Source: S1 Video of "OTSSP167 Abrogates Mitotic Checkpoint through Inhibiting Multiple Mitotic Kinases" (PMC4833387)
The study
The authors test whether OTSSP167, a small molecule developed to inhibit the kinase MELK, interferes with mitosis in cultured human cancer cells. They block cells in mitosis with nocodazole, which depolymerizes microtubules, then either wash it out or leave it in, add the inhibitor or its solvent DMSO, and film the living cells.

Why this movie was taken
It is the solvent control for the washout experiment. An MCF7 (human breast cancer) cell arrested in mitosis was washed free of nocodazole and put in medium with DMSO, without inhibitor. Cells stably express mRFP-histone H2A, which marks chromosomes (red), over a grey phase-contrast image. Single panel, 40x objective, 15 frames, about 3.3 min apart by the printed clock (hr:min:sec), which runs from 00:08:07 to 00:54:32. The caption says filming began about 10 min after DMSO addition because of refocusing; whether the clock's zero is the addition is not stated. No scale bar is visible.

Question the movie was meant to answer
After nocodazole is removed and only solvent is present, what do the chromosomes and the cell's shape do, and when?

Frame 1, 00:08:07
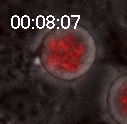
This MCF7 cell is held in a prometaphase-like state: its chromosomes are condensed but unaligned, and mRFP-histone H2A shows them as a lobed, clumpy mass filling much of the cell, with no metaphase plate. The cell is a smooth sphere, as expected in mitosis, when cells loosen their adhesions and actomyosin cortical tension and osmotic pressure round them up. A neighbour at the edge of the field is also rounded.

In normal mitosis, spindle microtubules capture the kinetochores and bring the chromosomes to the equator. Unattached kinetochores generate the spindle checkpoint signal, which restrains the APC/C and so preserves cyclin B1 and securin. Nocodazole removes the microtubules and keeps that signal on. Once it is washed out, tubulin can repolymerize, and the cell should be able to build a bipolar spindle, align its chromosomes, satisfy the checkpoint, separate its sister chromatids and divide. Each step relies on mitotic kinases, so this solvent control sets the order and timing against which OTSSP167 can be judged.

Microtubules and kinetochores are unlabelled, so spindle regrowth may already have begun unseen; the histone pattern says only that alignment has not been achieved. The test is whether these chromosomes gather into a plate before they separate and the cell changes shape.

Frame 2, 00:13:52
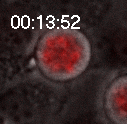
The cell is still in prometaphase nearly six minutes on: its chromosomes have shifted within the mass but show no plate and no separation. The mRFP-histone signal has gone from a few coarse lobes to a rounder, more even array, with the brighter clumps now mostly around the edge and a dimmer centre.

Regrowing microtubules are probably starting to push and pull on the chromosomes. In other human cells, early prometaphase chromosomes often form a ring around the nascent spindle, with their arms pushed outward, before they congress. A small focus change or rotation of the mass could give a similar pattern, so this is only a hint of spindle assembly.

The cell remains a smooth sphere, which fits high Cdk1–cyclin B1 activity and a checkpoint that is still on, as expected while kinetochores lack stable attachment. Its slight displacement is shared by the neighbour, so it is not cell migration.

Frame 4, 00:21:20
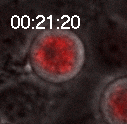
The chromosomes are still in prometaphase, but they now surround a clearer hollow, which fits the earlier hint that microtubules are regrowing without proving it. The chromosome-poor patch was faint at 00:13:52, and over the next seven minutes it darkens and settles to one side of the mass, with mRFP-histone H2A brightest around it. A single focus shift would be less likely to deepen the same gap progressively, although slow rotation of the mass is still possible.

The hollow may mark where a microtubule aster or a small nascent spindle is pushing chromosome arms outward, through polymer growth and chromokinesins, while kinetochores are captured. The spindle poles may still be close together, or the spindle may be viewed end-on; without a tubulin marker these cannot be told apart. Gaps are not unique to regrowth: in this study's companion movies, a cell kept in nocodazole with DMSO shows almost none, but one kept in nocodazole with OTSSP167 shows gaps nearly as deep.

No plate has formed and no chromatids have separated. The cell is still spherical, consistent with sustained Cdk1 activity and a checkpoint that has not been satisfied. Recovery from nocodazole therefore appears gradual, with rearrangement preceding any alignment.

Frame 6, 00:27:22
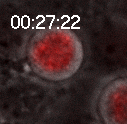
The chromosomes remain in prometaphase but are still being rearranged: the hollow they surrounded has closed. It narrows to a slit by 00:24:21 and is no longer distinct at 00:27:22, leaving mRFP-histone H2A spread fairly evenly through a broad mass. This mass now sits off-centre, with more chromosome-free cytoplasm on one side.

Chromosomes may have moved into the gap as kinetochores gained microtubule attachments. In HeLa cells a prometaphase ring of laterally attached chromosomes fills in as end-on attachments form and the ring becomes a plate (PMC5832872), so a short-lived hollow is compatible with a growing spindle. The mass has not shrunk while the gap filled, however, so there is no sign yet of chromosomes being drawn together. Alternatively, the whole array may have rotated, hiding the gap behind chromosomes, or a slight focus change may have blurred it.

No edge-on plate is visible; a plate viewed face-on could look like a broad disc, so some alignment cannot be excluded. The cell stays round and its chromatids have not visibly separated, so there is no sign of anaphase, consistent with an active checkpoint.

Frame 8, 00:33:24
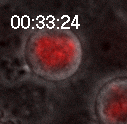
The chromosomes are now being drawn together, the first sign in this cell that they may be congressing. By 00:30:23 the broad mRFP-histone H2A mass has narrowed along one axis into an oblong. At 00:33:24 it is still compact and wider than it is deep, with more chromosome-free cytoplasm on both of its long sides. The long axis also seems to have turned between those two frames.

Narrowing along one axis is what a bipolar spindle would produce as kinetochores gain attachments from both poles and motors such as CENP-E, with polar ejection forces, bring chromosomes toward the equator. The turn could be the spindle rotating. However, an already flattened array tilting toward edge-on would look similar, and the spindle is unlabelled.

The mass is still too thick and irregular to call a metaphase plate. The cell stays round with no chromatid separation, so the checkpoint is probably still holding back the APC/C.

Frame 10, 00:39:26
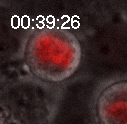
The chromosomes are still gathering, but the mass has not yet become a thin plate. At 00:36:26 the mRFP-histone H2A array is oblong and slightly narrower than three minutes before, with a small lobe protruding from one long side, probably chromosomes not yet drawn in. By 00:39:26 that lobe is no longer distinct; one long side is straighter, and the array has tilted by about 20°.

The lobe's loss could mean late chromosomes were pulled toward the equator, although it may simply have turned out of view. The changing tilt again suggests the whole array is rotating, as a spindle does when dynein at the cortex pulls on astral microtubules. The neighbour's chromosomes had already begun to gather by 00:33:24. Since then its main mass has hardly narrowed, but the chromatin lying outside it has thinned, probably as outlying chromosomes joined. Similar gathering in both cells favours a shared recovery from nocodazole over a chance viewing angle in one.

Both cells remain round and no chromatids have separated. That does not show the checkpoint is still on: in HeLa cells anaphase starts only once most cyclin B1 has been degraded (PMC4169584), so it could already be satisfied in this cell.

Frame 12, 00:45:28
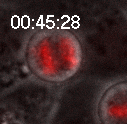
The cell has entered anaphase: its sister chromatids have separated and are moving apart. At 00:42:29 mRFP-histone H2A still shows one broad mass, turned about 45° more steeply across the cell; three minutes later there are two roughly parallel bands with a chromosome-poor zone between them. So abrupt a split points to separase cutting cohesin after APC/C-Cdc20 destroyed securin, with shortening kinetochore fibres and probably spindle elongation pulling the sets apart. It also implies a working bipolar spindle.

The sets have parted almost at right angles to the long axis the mass had at 00:42:29, so that thick mass was probably a metaphase plate seen tilted. Because securin and cyclin B1 take minutes to degrade, the checkpoint was probably satisfied by around 00:39:26. Faint signal on the polar side of one band and in the gap could be stray chromosomes or out-of-focus chromatin.

The cell remains round, without a furrow. Its neighbour has compacted its chromosomes into a narrow metaphase plate but has not separated them. Outlying chromatin still visible beside that plate at 00:42:29 has almost gone, so recovery is similar but the neighbour finished aligning later.

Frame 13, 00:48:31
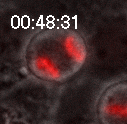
The cell has moved into late anaphase: its two chromatid sets are about one and a half times as far apart as three minutes ago, and each lies close to the cortex. mRFP-histone H2A shows two narrower, sharper bars, probably because the chromatids are compacting as they are drawn poleward, though better alignment with the focal plane could also sharpen them. The gap is now clear of distinct chromatin, so the faint signal noted earlier was probably out of focus or trailing arms that have caught up; no obvious bridge or laggard remains.

The division axis has turned, and the cell has lengthened modestly along it, fitting spindle elongation (anaphase B) with cortical relaxation at the poles. The flank between the sets has flattened on one side, possibly the start of a furrow, where midzone centralspindlin and Ect2 would activate RhoA and actomyosin. No clear ingression is visible yet.

The neighbour still holds its metaphase plate.

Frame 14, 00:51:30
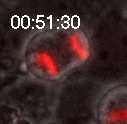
The cell has begun cytokinesis: the flank that had flattened by 00:48:31 is now a clear concave furrow, midway between the chromatid sets. This supports reading the flattening as its start and places visible ingression about 6–9 minutes after anaphase onset, close to the 6–8 minutes at which HeLa cells specify a furrow (PMC8490981). The position fits midzone signalling to RhoA, with myosin II constricting cortical actin. Ingression looks one-sided so far, although the clock hides part of the opposite edge. In many other animal cells one side of the ring ingresses first (PMC12013513), so this need not be a defect.

Chromatid separation has slowed, the sets being about 11% farther apart after a gain of over 40% in the previous three minutes, so poleward movement is probably nearing its end while cortical contraction takes over. mRFP-histone H2A remains in two dense bars with no visible bridge. A very faint patch lies between them, nearer one set; it may be a lagging fragment or out-of-focus chromatin. One bar now curves around its pole, as chromatids do when their kinetochores converge there, and has more cytoplasm behind it.

The neighbour, partly out of view, shows no separation.

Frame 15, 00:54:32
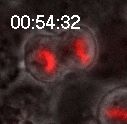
The cell is well into cytokinesis: its cortex now indents on both flanks between the chromatid sets, giving two lobes joined by a still-broad neck. The second side of the furrow either lagged or was hidden by the clock. A RhoA-driven actomyosin ring is probably constricting around the midzone.

The chromatid sets are hardly farther apart, but the cell has lengthened and more cytoplasm lies beyond one set, so the polar cortex is probably expanding as the equator contracts. Both mRFP-histone H2A masses now curve around their poles, with no visible bridge. A faint fleck still lies between them, now as a small spot nearer one set. It could be a lagging chromatid or fragment, which nocodazole recovery might leave through faulty attachments, but it is near the detection limit. One mass is dimmer, perhaps from tilt; neither clearly shows decondensation or a re-formed nucleus.

The neighbour keeps its metaphase plate, at least nine minutes after it formed. In solvent, then, this cell began gathering its chromosomes by about 00:30, entered anaphase between 00:42:29 and 00:45:28, and furrowed by 00:51:30. The movie ends before abscission.

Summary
After nocodazole washout, a mitotic cell can repolymerize tubulin, rebuild a bipolar spindle and attach its kinetochores. The checkpoint then releases APC/C-Cdc20, which destroys securin and cyclin B1, freeing separase and lowering Cdk1 activity. Microtubules, checkpoint and APC/C were unlabelled, so here this sequence is inferred from mRFP-histone H2A and cell shape.

The MCF7 cell began round, with condensed, unaligned chromosomes (00:08:07). The chromosomes rearranged around a temporary hollow, clearest at 00:21:20 and gone by 00:27:22. They gathered into an oblong mass from 00:30:23, which turned through roughly a right angle and stayed thick until 00:42:29. Sister chromatids had separated by 00:45:28 and neared the cortex by 00:48:31, as the cell lengthened and one flank flattened. A furrow was clear on that flank by 00:51:30 and on both flanks by 00:54:32, when two lobes remained joined by a broad neck. The neighbour began to gather its chromosomes by 00:33:24 and formed a narrow plate by 00:45:28, but did not visibly enter anaphase.

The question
The movie answers the question clearly for one cell up to mid-cytokinesis. With solvent alone, the chromosomes gathered from about 00:30, separated between 00:42:29 and 00:45:28, and moved into two sets without a visible bridge (00:48:31). The cell stayed round until anaphase, then elongated and furrowed (00:48:31 to 00:54:32).

Alignment is answered only partly: no thin plate was seen in this cell. The sets parted almost perpendicular to the last long axis of the mass, so it was probably a plate seen tilted. Abscission, nuclear re-formation and respreading fall after the end. Times from washout are uncertain because the clock's zero is unstated. One dividing cell and one undivided neighbour cannot give typical timing.

The companion movies, one main cell each, give the contrast. A cell left in nocodazole with DMSO stayed round and unaligned for about three hours, so division here fits release from the drug. A cell washed into OTSSP167 lost its round shape by about 00:22 on its own clock and showed no plate, chromatid separation or completed furrow by 00:43:52.

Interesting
1. *A transient chromosome-free hollow (00:13:52 to 00:24:21).* It could mark a nascent spindle surrounded by a chromosome ring, which in HeLa cells fills in as the plate forms (PMC5832872). My confidence is low: rotation or focus could contribute, and a cell held in nocodazole with OTSSP167 shows gaps nearly as deep. Z-stacks with labelled tubulin and centrosomes would test whether microtubules fill it.

2. *Unequal progress in neighbours.* The adjacent cell held its plate for at least nine minutes while this cell divided. Outlying chromatin was still visible beside its band at 00:42:29, so late attachment is a likely cause, though part of that cell is out of view. Imaging Mad2 and cyclin B1 in many whole cells would separate late attachment from slow APC/C activity.

3. *Chromatin left away from the poles as the cell furrows.* Both sets were near the cortex at 00:48:31, but by 00:54:32 one had more cytoplasm behind it. Polar cortex expansion is likely; asymmetric spindle positioning is possible. Labelling membrane, myosin II and spindle poles in 3D would show which structures move.

4. *A faint fleck between the sets (00:51:30 and 00:54:32).* It may be a lagging chromatid or fragment, or out-of-focus chromatin. Z-stacks with a kinetochore marker, followed into the next interphase, would show whether it becomes a micronucleus.

